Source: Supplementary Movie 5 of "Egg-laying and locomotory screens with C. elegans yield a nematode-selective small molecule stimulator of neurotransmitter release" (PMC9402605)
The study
The authors test a library of small molecules, already known to act on worms, for effects on egg-laying in adult Caenorhabditis elegans hermaphrodites. They then survey how worms move on the compounds that change egg-laying, looking for candidate drugs against parasitic nematodes.

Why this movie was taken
It is one example from the locomotion survey; a separate movie shows worms on solvent (DMSO) alone. A wild-type worm (strain N2) is on solid agar medium containing 60 µM of a library compound and has been there for 80 min. The printed label calls the compound wact-46, but the paper's file description says wact-45; which is right is unsure. Transmitted-light, greyscale view, single panel, no fluorescent marker; the worm is dark on a grey background. Survey worms were young adults or late fourth-stage larvae. Scale bar 100 µm (printed as "100 µM"). The frame interval is not given, there is no running clock, and many frames are repeats.

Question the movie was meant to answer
How does a worm move on this compound, and does its movement differ from ordinary sinusoidal crawling?

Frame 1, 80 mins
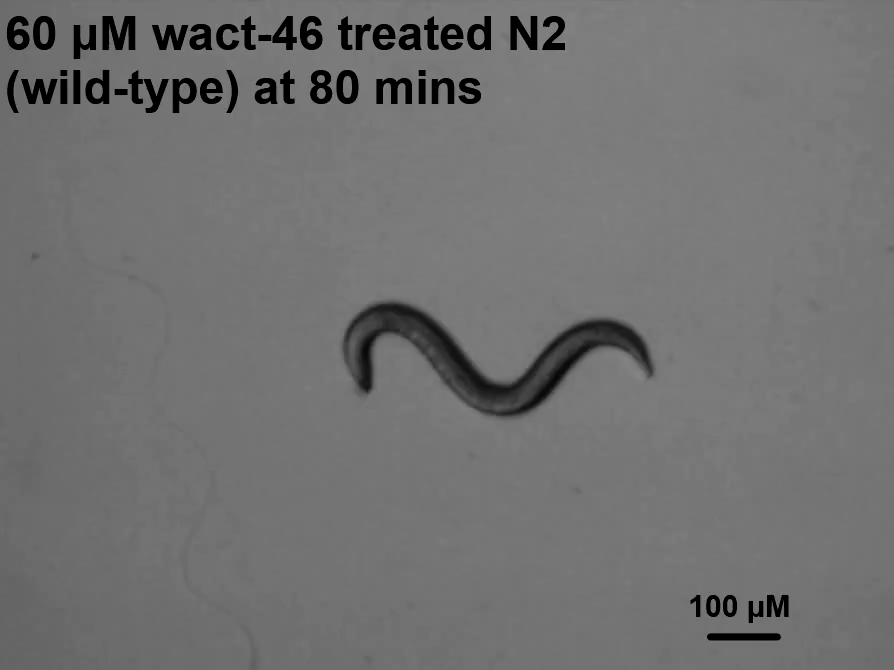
The system is the worm's crawling circuit, and at this instant it holds a nearly ordinary sinusoidal posture. The animal lies on its side, so bends run dorsoventrally. Each bend forms where body-wall muscle shortens on one side while the opposite side relaxes. In untreated worms, cholinergic motor neurons excite the muscle and GABAergic neurons relax the opposing side. B-type cholinergic neurons drive forward crawling and A-type drive backing, and stretch feedback helps pass each bend along the body.

Egg-laying relies on other muscles and some dedicated neurons, but shares transmitters such as acetylcholine and serotonin with locomotion. A compound that changes egg-laying could therefore also disturb crawling, and this movie tests that for one such compound.

After 80 min on it, the worm makes three alternating bends along an evenly thick body, so it is neither limp and straight nor tightly shortened, and dorsal and ventral muscles can still take up opposing states. The bend nearest the blunter end is the deepest, hooking that tip back. The other end tapers to a fine point and is probably the tail, though I would not fix polarity yet. One posture cannot show whether the bends travel, reverse or stay frozen; the coming frames must.

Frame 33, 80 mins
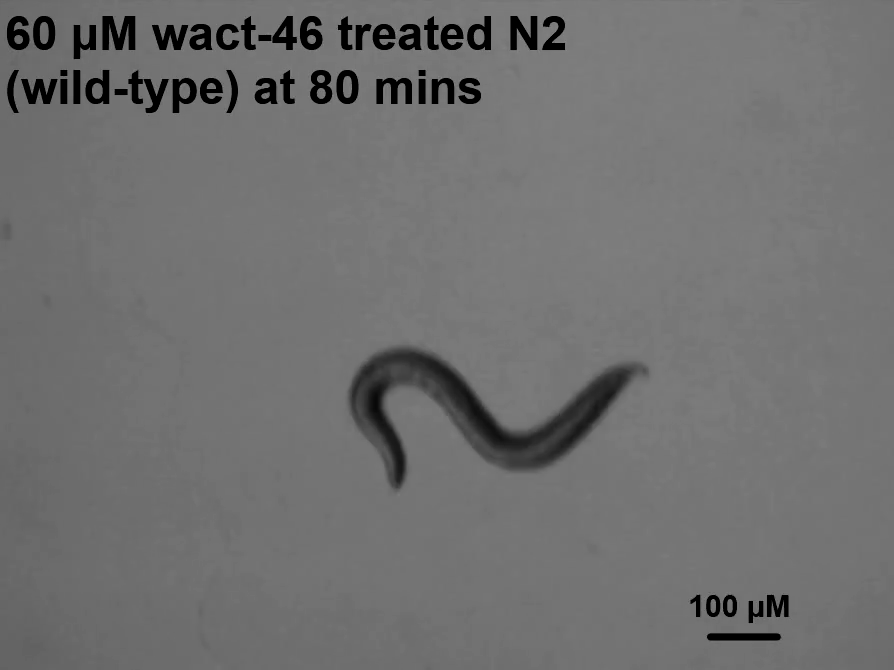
The worm is crawling forward: bends pass from the blunt end toward the tapered end, which now makes the blunt end almost certainly the head. Judged against marks on the agar, the deep anterior bend and the mid-body bend stay nearly in place while the body slides through them by about a tenth of its length. The head advances and the tail is drawn along the same track, so thrust is gained with little slipping.

The hindmost bend shrinks smoothly and runs off the tail, leaving that region nearly straight, as posterior muscle there relaxes. At the head, the tip begins a slight counterbend, probably the start of the next half-wave. This order fits B-type motor neurons driving forward crawling, with stretch feedback passing each bend back, though neither is visible here.

So at this moment the compound has not paralysed or uncoordinated the animal. The unknown frame interval leaves any slowing undetermined.

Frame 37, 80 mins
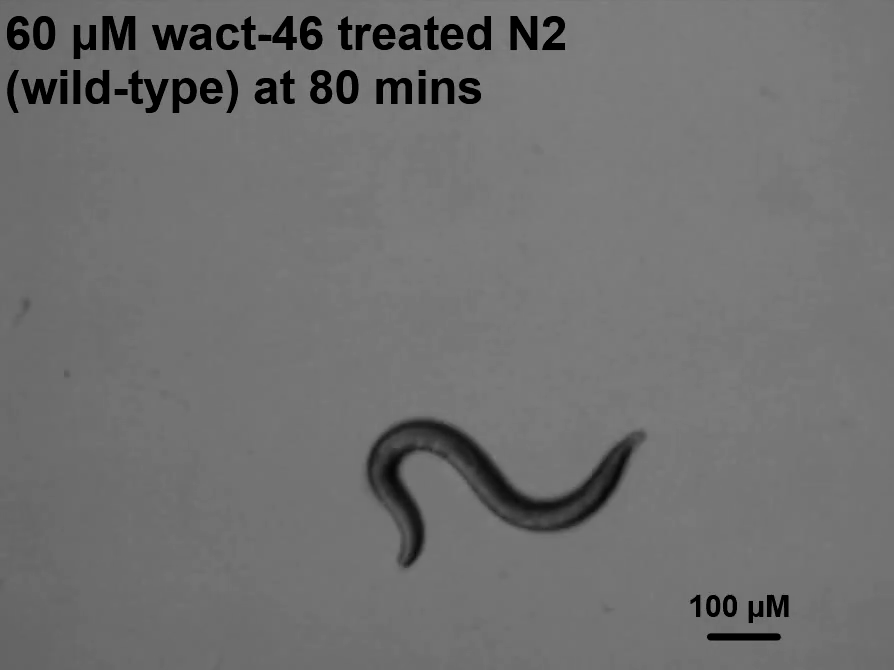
The worm is still in forward crawling, starting one half-wave at the head while the last reaches the tail. The plate has shifted under the camera; measured against marks on the agar, the tail is drawn forward by a few percent of body length, while the deep anterior bend stays almost in place.

The head's slight counterbend has become clear, as muscle on the side opposite the deep bend shortens near the tip. Meanwhile the mid-body bend broadens backward, curving the formerly straight posterior, and the last trace of the old hook at the tail tip is gone. A frozen posture would not show both changes; they support a travelling wave, probably carried along the B-type motor neurons by stretch feedback.

The mid-body bend shifts sideways by less than a body width, so there may be slight slipping. Coordination looks ordinary on the compound, but speed cannot be judged.

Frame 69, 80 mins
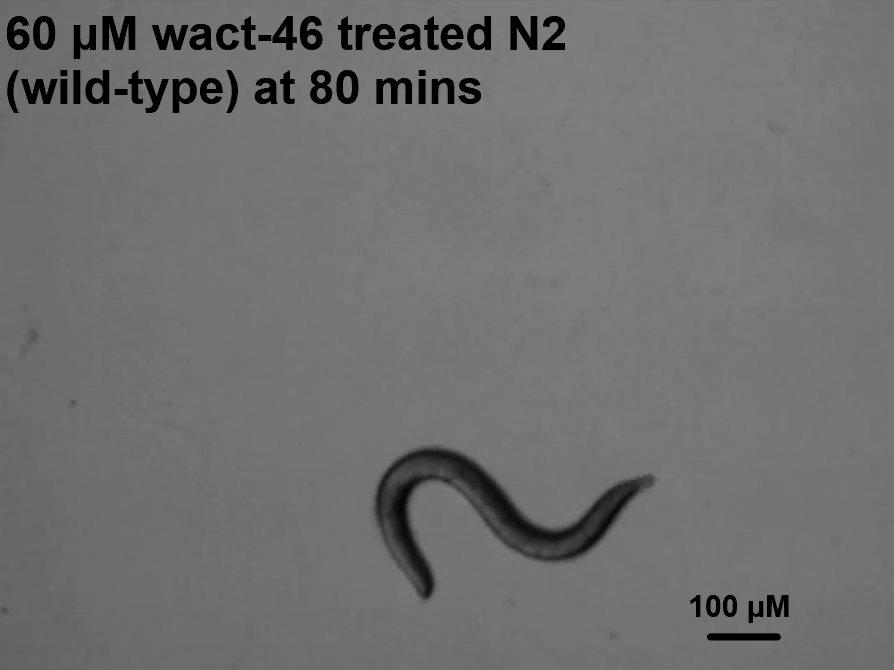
The worm switches from forward crawling to a short reversal. Against marks on the agar, it first advances by roughly 5% of body length: the tail is drawn in and the head counterbend deepens into a clear hook. Then the head withdraws and straightens, losing the hook, while the tail pushes back by a similar amount and its tip turns outward into a new, opposite bend. The anterior and mid-body bends stay nearly in place, so the body slips back along its track. The head's new half-wave is therefore cancelled before it travels down the body.

A bend starting at the tail while the head retracts suggests that drive has passed from B-type to A-type motor neurons, probably through command interneurons such as AVA, though none is visible. Late in the interval movement almost stops, perhaps a pause.

Untreated worms also reverse spontaneously, so one brief reversal is no evidence of a drug effect; frequent repeats could be.

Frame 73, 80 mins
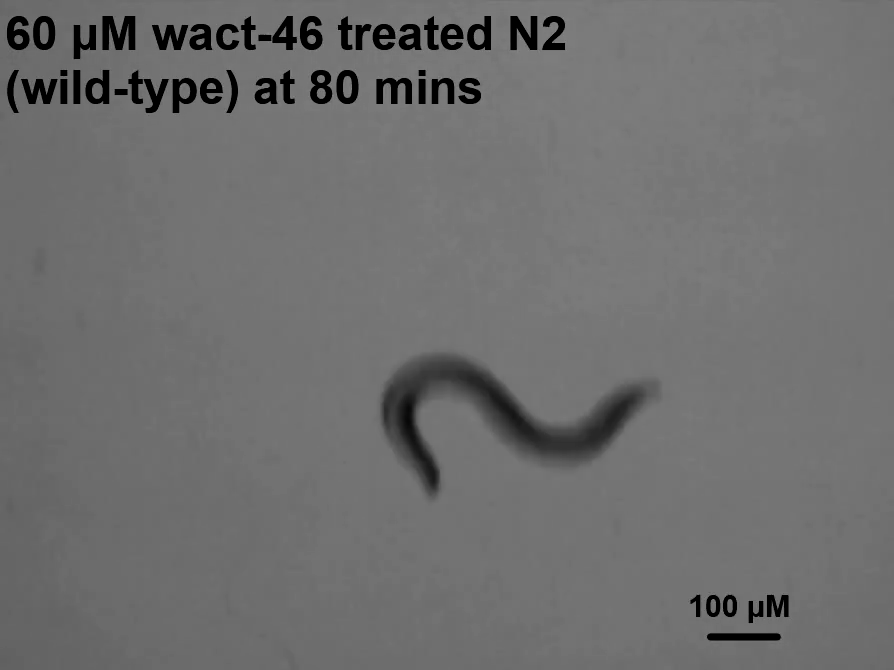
The worm pauses and holds its posture, with no clear sign that either the reversal or forward crawling has resumed. The anterior bend, mid-body bend and outturned tail tip keep nearly the same depth and spacing, and the head shows no new hook. Nearly all of the displacement is shared by the whole body and by a mark on the agar, so it is the plate being moved; the resulting blur would hide a slip of a few percent of body length.

This supports the earlier suspicion of a pause. The bends persist without travelling, so the body has not gone straight. Probably muscle tone, helped by the groove and surface film that hold a worm on agar, keeps the shape while neither A- nor B-type motor neurons drive a wave.

Untreated worms also pause around reversals. Because the interval is unknown and frames repeat, this stillness may be very short, and it does not yet indicate paralysis by the compound.

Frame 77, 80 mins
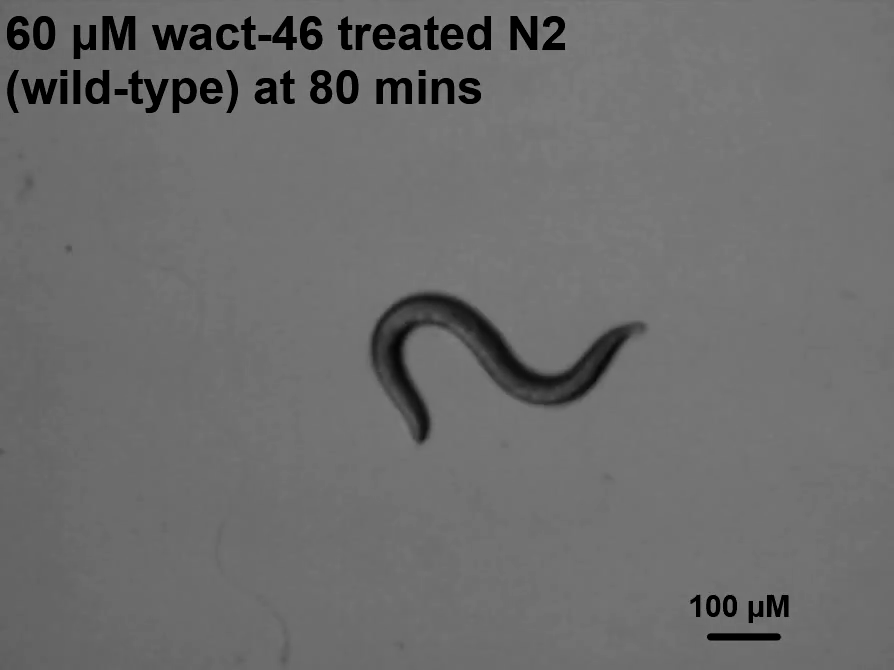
The worm is still pausing, or has only just begun to move again, and it keeps the same S-shaped posture. Nearly all the displacement is shared by the whole body and is mainly plate movement, so it gives no evidence of crawling. The anterior and mid-body bends keep their depth, and neither has clearly travelled along the body.

The head tip now turns slightly away from the deep anterior bend, perhaps the first sign of a new forward half-wave as muscle on the opposite side shortens. The tail tip stays turned outward, so the posterior bend left by the reversal has not been cleared. Blur in the previous frame could have hidden both shapes, so I would not call either a new movement.

With the body now sharp, its outline is smooth and evenly thick, without local kinks. That argues against patchy muscle contraction, but a held posture cannot distinguish an ordinary pause from drug-induced slowing.

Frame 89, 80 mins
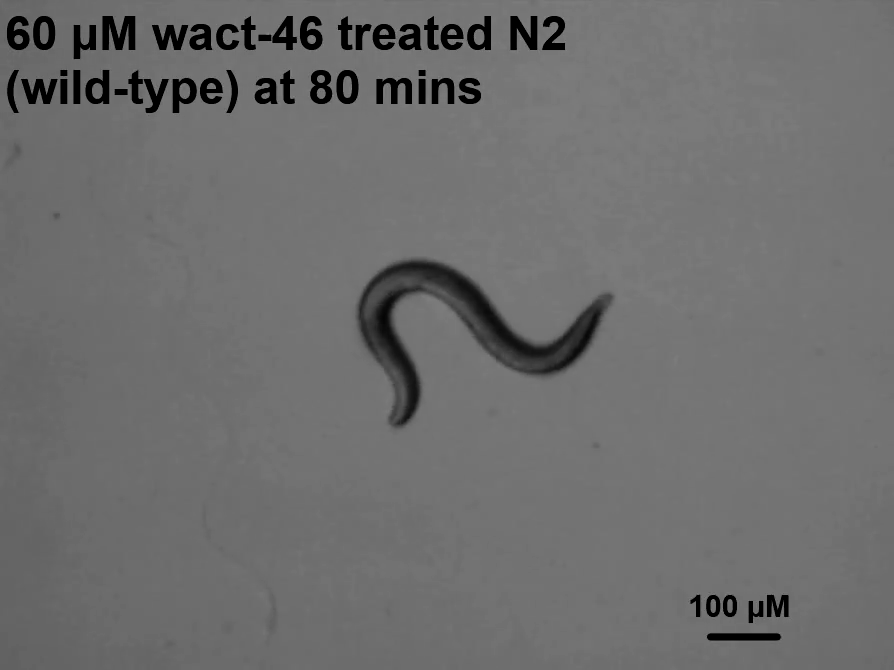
The worm has resumed forward crawling, so the stillness was a pause and not paralysis. Against marks on the agar, the head advances and the tail is drawn in, each by roughly 4-5% of body length. The anterior and mid-body bends stay almost in place, so the body again slides through its own curves with little slip.

At the head, the slight counterbend grows steadily into a clear hook, rebuilding the half-wave that the reversal cancelled. The earlier hint at the head tip was therefore probably the restart. At the other end, the outturned tail tip straightens as the tail follows the track forward, clearing the bend left by backing.

Drive has probably returned from A-type to B-type motor neurons, with command interneurons such as AVB engaged, though none is visible. On this compound, then, the animal can reverse, pause and restart in coordinated order. Its speed, and how often it does this compared with untreated worms, remain unknown.

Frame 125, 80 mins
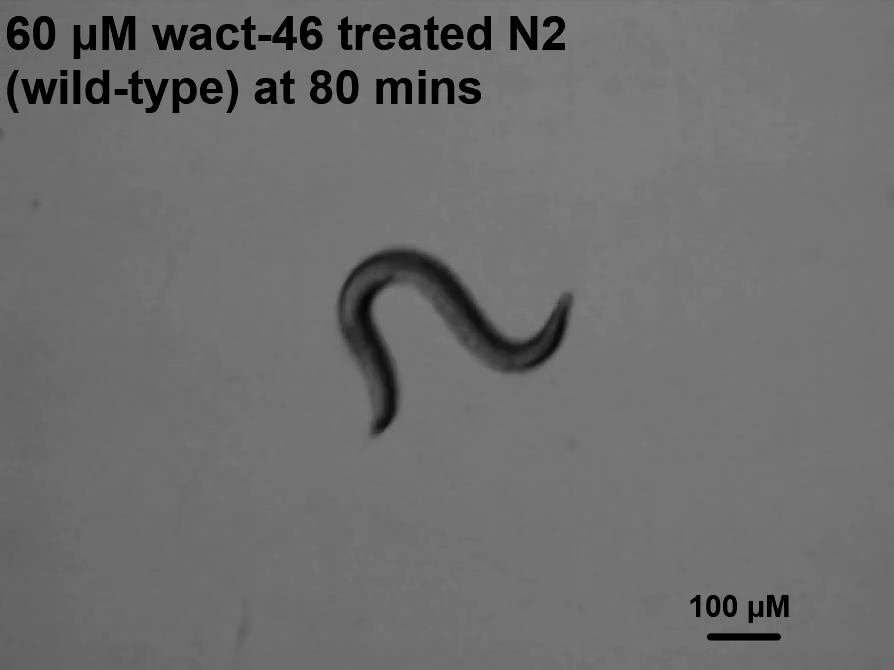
The worm crawls forward only in a short bout, then falters before the head's half-wave can travel down the body. Against marks on the agar, the head first advances and the tail is drawn in, each by roughly 3-4% of body length, with the body following its own curves. The head hook then loosens, and the head draws back slightly as the tail pushes out. That resembles a second, smaller reversal, but it is near the limit of measurement. By the end, the head has extended and hooked again, suggesting another forward attempt, though blur makes its extent uncertain.

The head can straighten through local neck-muscle movement alone. The matching tail shift favours brief competition between the forward (B-type) and backward (A-type) drives, which is only inferred.

The anterior and mid-body bends persist, so the muscles still bend the body smoothly, but progress is small and hesitant. A second interruption makes a drug effect more plausible, but without timing or an untreated comparison it does not establish one.

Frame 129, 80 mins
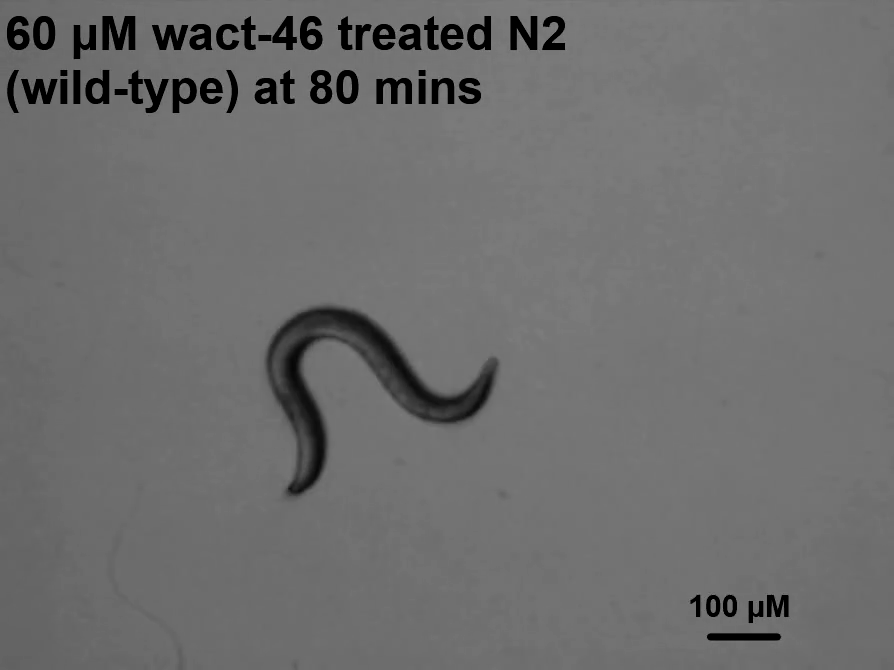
The worm continues its forward attempt, and with the blur gone the head's new half-wave is clear. Measured against marks on the agar, the body moves ahead by 2-3% of its length and the head curls further into its hook, as muscle on the side opposite the deep anterior bend shortens. The tail tip is drawn in by a similar amount, so this is a small advance of the whole animal as well as a local neck movement. The anterior bend flattens by a fraction of a body width, and the mid-body bend stays in place.

This supports renewed forward drive, probably through B-type motor neurons. However, the half-wave remains confined to the head, so a full cycle still has not followed the reversal. That fits hesitant progress, but could also reflect a short sampling interval.

The tapered end shows a pale, rounded tip, but it remains the narrower end at every matched distance from its tip, so the blunt end is still probably the head and this movement still probably forward.

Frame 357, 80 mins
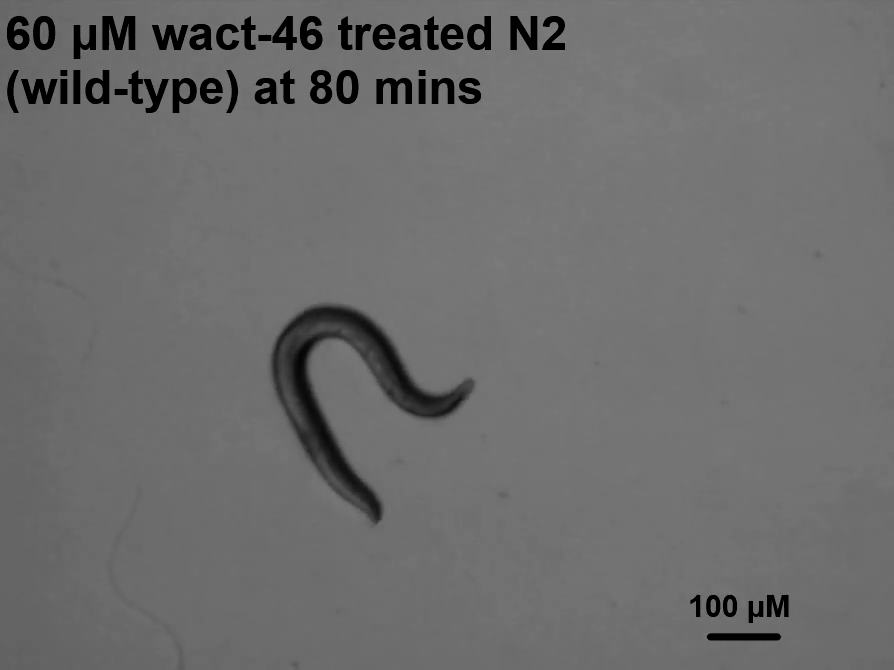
The worm shuttles back and forth along its own track instead of sustaining a run. A brief advance of about 7% of body length gives way to a larger reversal of about 13%: the tail pushes out and curls, and the head's half-wave is cancelled. Late in this backing the head bends the same way as the deep anterior bend, until the front third forms a deep curl with its tip near the mid-body. The tail meanwhile swings straight and starts an opposite bend, as expected when A-type drive starts waves at the rear. Seen as a fine, whip-like point, the tapered end is now clearly the tail.

The head then uncurls and swings to the other side, and the body surges forward by 15-20%, forming a new half-wave and pulling the tail in. That half-wave soon disappears: the front straightens and swings sideways, with a small withdrawal of about 4%.

The two main bends stay nearly fixed on the agar, so most displacement is sliding through existing curves, with a net gain of only about a tenth of body length. Body-wall muscle on both sides clearly still works. Frequent switching between A-type (backward) and B-type (forward) drive probably explains this better than muscle failure, though neither is visible.

Repeated reversals make a drug effect more plausible, but unknown timing and a single animal leave it unproven.

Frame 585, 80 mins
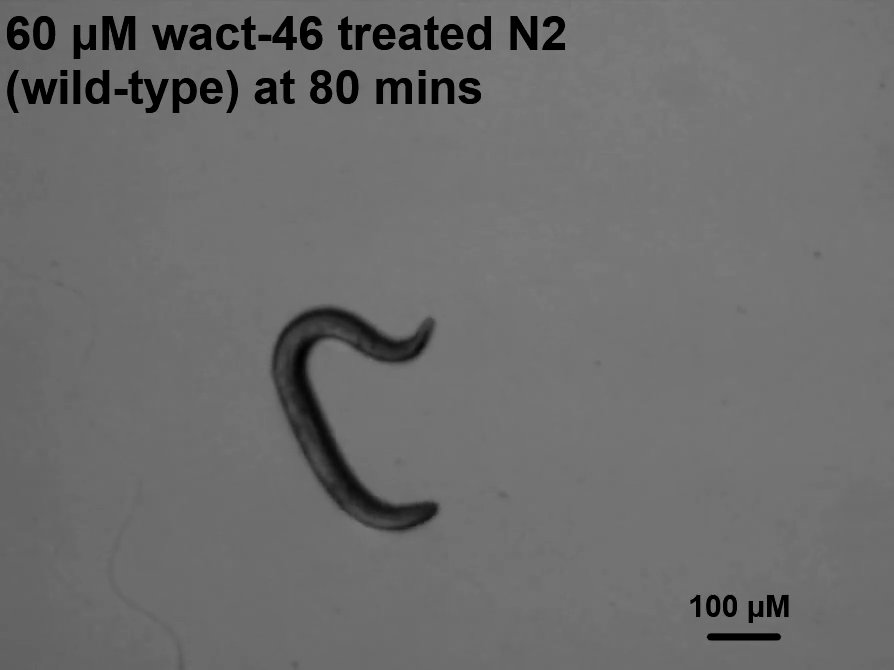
The worm makes two large surges and gives back most of each, and no bend is carried the full length of its body. It first slides forward by roughly 20% of body length, drawing the tail out of its hook, then backs by about 15% in two steps as the tail pushes out and curls up. A second surge of just over 20% follows, ending with the head curled hard to one side and the tail almost straight.

The head then sweeps right across to the opposite side, and the body backs again, by about 9%. The tail is pushed out and rebuilds its hook, and the half-wave that had just formed at the head is erased, leaving a C-shape whose rear curve is the old mid-body bend. The front third leaves its track in this sweep, while that deep bend stays nearly fixed on the agar.

These strong, smooth, two-sided bends show that muscle force is preserved. The fault, if there is one, more likely lies in sustaining one direction, perhaps through unstable switching between A- and B-type drive, because each head half-wave is cancelled before it can travel.

Two reversals in succession strengthen the case for abnormal locomotion, though untreated worms also reverse and turn; a comparable solvent control is needed to attribute this to the compound.

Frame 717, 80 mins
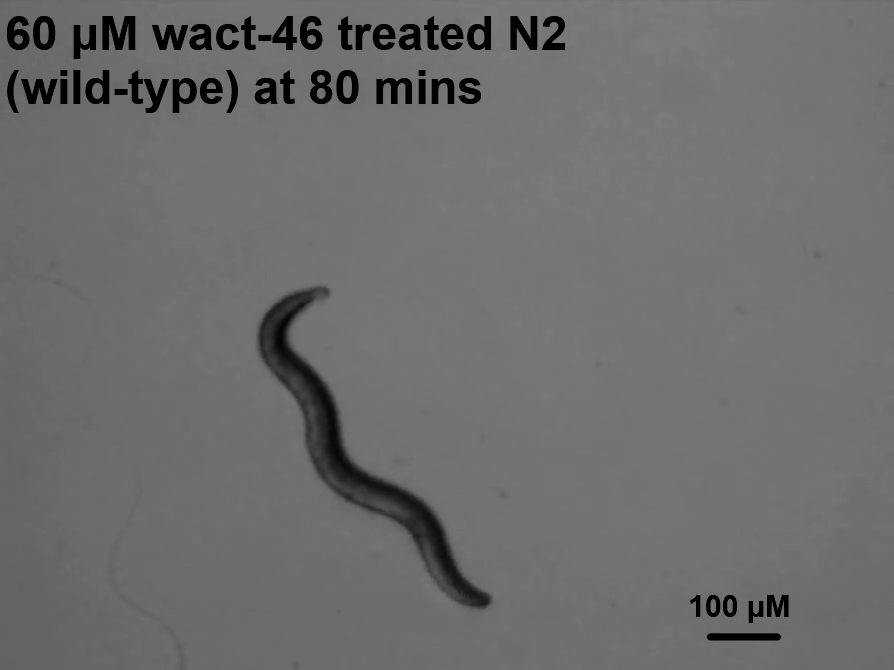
The worm advances by about a quarter of a body length and this time keeps the ground, so it can still sustain forward drive and pass bends backward. The distance is little more than in its earlier surges; the difference is that no reversal cancels it. The front first curls more deeply while the body nearly stops, then swings to the opposite side. The half-wave this starts stays roughly fixed on the agar as the body slides through it, ending well behind the head, which has begun yet another bend. That order suggests renewed B-type drive with intact stretch feedback.

The bend that began as the head's curl passes back to mid-body, about a third of the way along the animal, slipping on the agar as it forms. The long straight mid-body also gains a counterbend, turning a C into a nearly regular, shallower wave. The tail loses its hook, swings inside its old track and is drawn around the rear bend.

This weakens my suggestion that direction cannot be sustained. Intermittent switching still fits the earlier shuttling, but normal reversals remain possible, and drug-induced slowing cannot be judged.

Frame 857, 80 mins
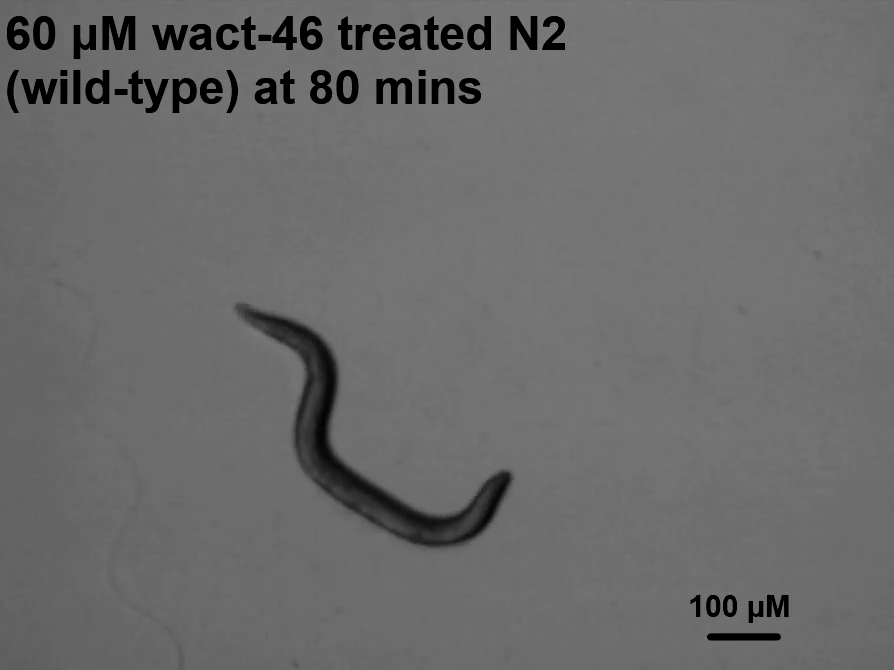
The worm makes wide head searches with almost no net advance, so its drive is active but poorly converted into travel. With the agar still, the front third, taking the blunt end as head, straightens, bends one way, swings into a deep opposite curl, then unwinds and hooks back. That deep half-wave disappears where it formed instead of moving rearward, so dorsal and ventral muscle can reverse their roles fully while propagation again looks unreliable.

Behind it, the mid-body bends do shift tailward along the body, and the tail loses its initial hook. But these bends also move tailward on the agar by roughly 5–10% of body length, so much of the wave slips or is offset by brief backing.

Head-motor circuits probably swing the front while sustained B-type drive is weak or interrupted; an ordinary pause with searching remains possible. After the previous long advance, this favours intermittent coordination over fixed failure, but the compound's role still needs the solvent comparison.

